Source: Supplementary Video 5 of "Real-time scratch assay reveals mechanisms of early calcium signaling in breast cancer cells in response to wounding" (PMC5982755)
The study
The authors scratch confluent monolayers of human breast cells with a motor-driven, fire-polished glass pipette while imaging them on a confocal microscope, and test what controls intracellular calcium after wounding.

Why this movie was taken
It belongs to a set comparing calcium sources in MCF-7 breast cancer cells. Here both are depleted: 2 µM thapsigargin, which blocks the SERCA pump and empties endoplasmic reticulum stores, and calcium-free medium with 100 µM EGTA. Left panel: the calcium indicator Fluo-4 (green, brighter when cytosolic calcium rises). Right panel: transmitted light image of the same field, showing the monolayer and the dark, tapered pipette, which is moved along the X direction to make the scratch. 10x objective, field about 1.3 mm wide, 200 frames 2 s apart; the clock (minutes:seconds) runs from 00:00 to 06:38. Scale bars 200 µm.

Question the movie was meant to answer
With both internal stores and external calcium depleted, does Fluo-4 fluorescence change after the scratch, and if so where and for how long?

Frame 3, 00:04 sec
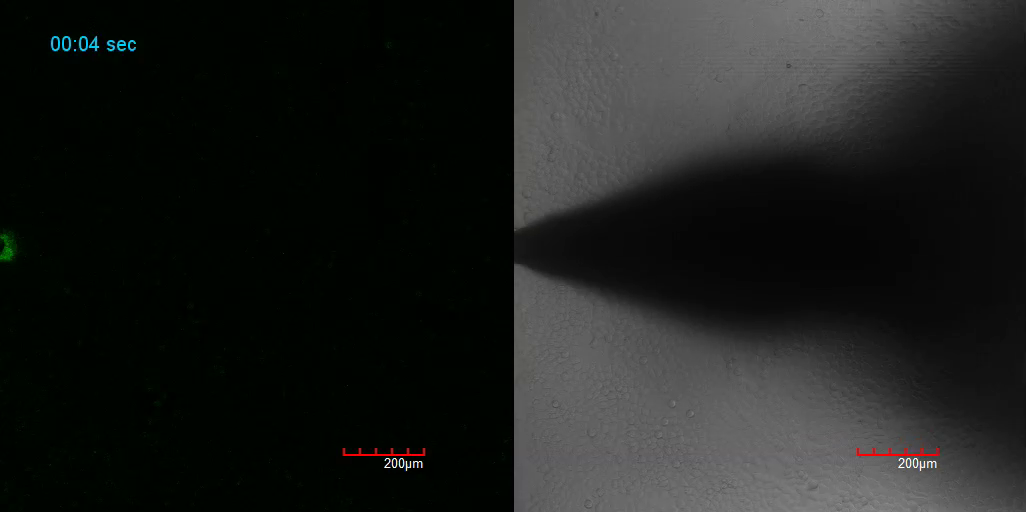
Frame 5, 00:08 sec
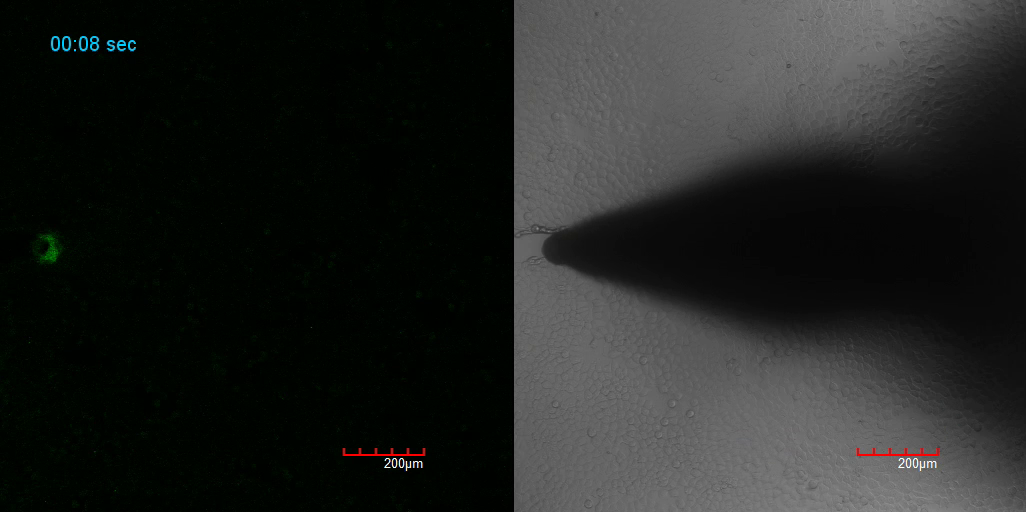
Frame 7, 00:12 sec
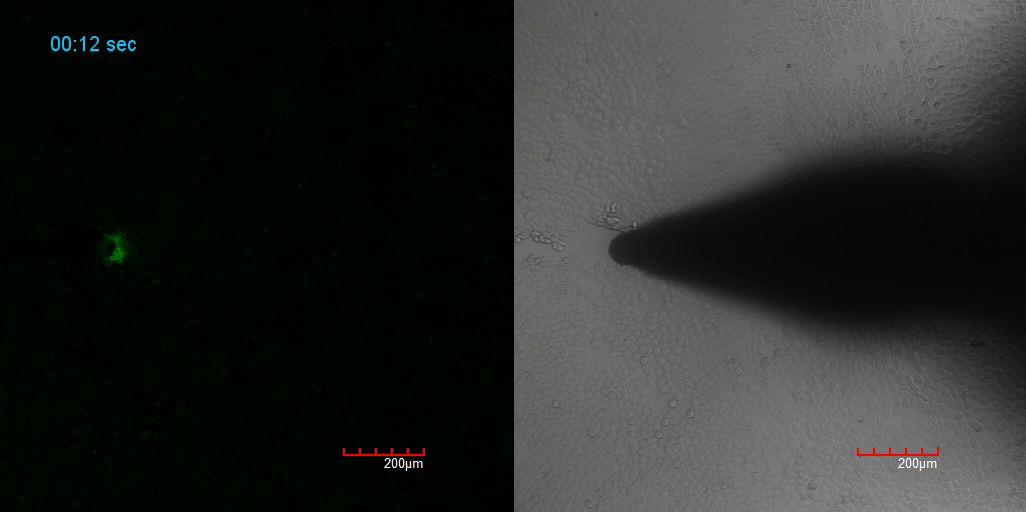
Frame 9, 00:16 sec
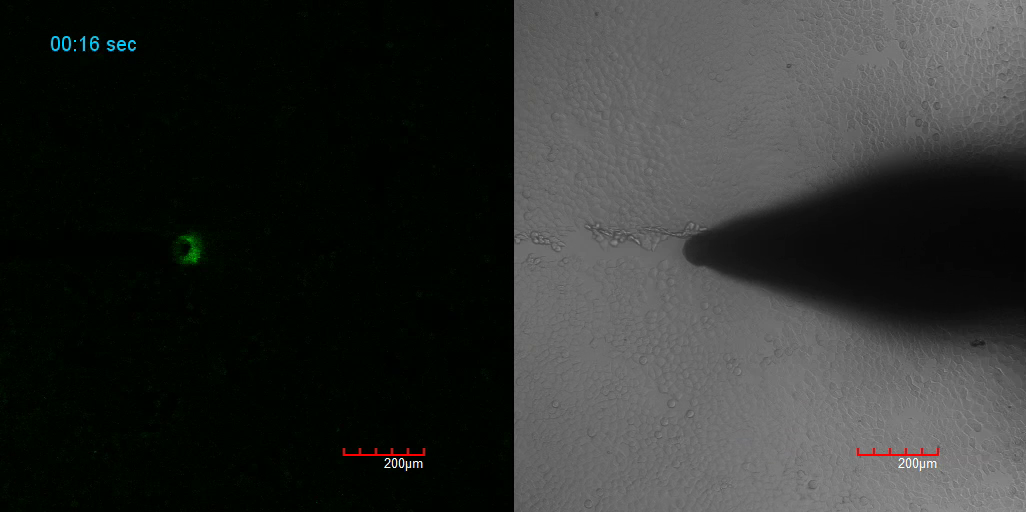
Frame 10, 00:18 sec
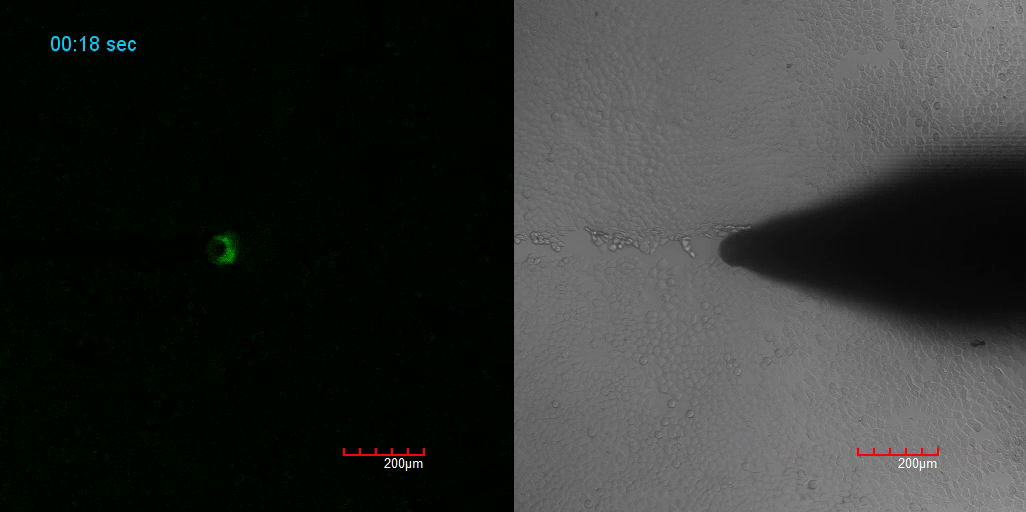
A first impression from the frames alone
The Fluo-4 crescent leaves no trailing tail, even as the tip speeds up by roughly half. Seen: the tip advances about 80-95 µm per 2 s early on and about 125-145 µm per 2 s near the end. The signal stays a compact crescent on the advancing side of a dark core, with no comet tail in the lane or along the margins. Established: cells clear cytosolic calcium over seconds, and SERCA block should slow this. Inference: if cells left behind carried a decaying calcium rise, a tail of about speed times decay time should appear and lengthen as the tip accelerates. At 40-70 µm/s, decay over even one second would leave a tail tens of µm long. The signal is therefore probably carried with the glass or destroyed with the cells, rather than being a transient in surviving edge cells. This argument is stronger than the 2 s frame limit used in the notes.

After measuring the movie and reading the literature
Glow rides the probe, leaving no calcium trail
In one movie of breast cancer cells emptied of calcium and then scratched, the only bright calcium-dye signal is a ring that moves with the glass probe, while the cells left behind stay close to their resting level, so the small blip measured during this scratch comes from the ring at the probe.

Tests that would settle the cause could not be run: there is one doubly depleted movie, at 2 s per frame, without a calcium-insensitive dye, and tip speed rises together with distance. What follows is firm on where the signal is, and tentative on what it is.

With stores and external calcium both depleted, the only bright Fluo-4 signal is a ring 65-80 µm high, brighter in front, at the moving bulb in 14 of 14 frames. Eight seconds after it passes, the pixels it occupied are below baseline in 11 of 12 frames. Margins just behind the tip are +0.3 grey level, against about 90 in the ring; the same measure gives +15 to +43 in four other scratch movies, one per condition. So the missing trail is real at that sensitivity.

It is not a perfect zero. The upper margin reaches about +1 close behind the tip and falls with distance, and the tiny tail correlates with speed (r=0.79, n=11), the direction that would refute the finding. At fixed positions, however, there is no clear decay; the margin later creeps up, partly with whole-field drift. Strands seen behind the tip are peeled cell sheets.

The first reader's conclusion is reasonable, but one premise is not. Clearance over seconds does not apply under SERCA block: thapsigargin-only margins stay bright for over a minute. A comparable response should leave a long static trail at any speed, which makes the speed argument unnecessary.

The likeliest cause is crushed or scraped dye-loaded material at the bulb, carried or continually renewed. The signal doubles along this scratch, and the control tip dims while the glass is still in view, against optics alone. Against it, growth with distance is weak in EGTA (integral r=0.54) and reversed in the control (-0.65), and the ring's fine pattern has little memory once its mean shape is removed (0.34 at lag 1). Carried material and cells crushed afresh cannot be separated.

The paper reports complete block and shows images only after the tip has left. Its edge traces have a small early bump, 0.2±0.1 at peak in Supplementary Fig 3. Its region of interest on this movie gives 0.15-0.30 while the tip is in view and at most 0.003 in frames 1-20 with the tip masked; later values of 0.03-0.06 remain without any tip, partly drift. The scratch-time bump in this one movie is thus located at the probe. Extending that to the published average is inference. PMC6409003 describes the same abolition by SERCA block plus EGTA in another epithelium. What is left is a measurement caution, not new biology.

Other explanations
1) Cells in front of the bulb flash and are then destroyed, renewed each frame. For: bright leading side, faint forward haze (+1.2 grey at 40-80 px from the tip's trailing edge), weak residual pattern memory. Against: growth with distance in this movie. Not separable from carried material; overlaps the best explanation, about 0.35 as main source.
2) Optics: reflection or autofluorescence of glass. Against: doubling with distance, dim tip late in control. No glass-only control in the focal plane. About 0.1.
3) Sub-second transient in surviving margin cells. Against: margins near baseline at the first frame after passage and slow clearance in thapsigargin. 2 s frames leave it open; about 0.05.
4) The faint margin excess is weak residual calcium. For: upper-margin gradient behind the tip and tail-speed r=0.79. Against: no clear decay at fixed positions, later slow rise shared in part by far regions, co-location with textured or piled cells (spearman 0.46, pixels not independent). About 0.15.

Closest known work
PMC5982755 (source, opened): reports the block in this movie and plots a small early bump without assigning it to the probe in what I read.
PMC6409003 (opened at matched passages), nearest independent: bovine corneal endothelium, Fluo-4; says earlier work abolished the wound calcium wave with a SERCA inhibitor (CPA) plus EGTA. Same: double depletion abolishes the response. Differs: no tool-borne signal in passages read.
PMC4387530 (opened at matched passages): urothelial scratch, near-wound cells stay active longer; no tool-borne signal there.
PMC7895973 (search abstract only): MCF7 laser damage.
Left as new: only that in this movie the small scratch-time signal sits at the probe, so an edge region includes it. Searches covered titles and abstracts of open papers only.

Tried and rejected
Tail length against speed: the tail is too weak to fit and speed is confounded with position; the raw correlation (r=0.79, n=11) went against my reading and is reported. Fine-pattern correlation of the ring: weak, does not prove fixed debris. Mechanical-touch movie as glass-only control: different zoom, focal plane unclear, not used. Brightness across treatments: unknown gain and scaling, one movie each. A brightness claim of a calcium source is not made.

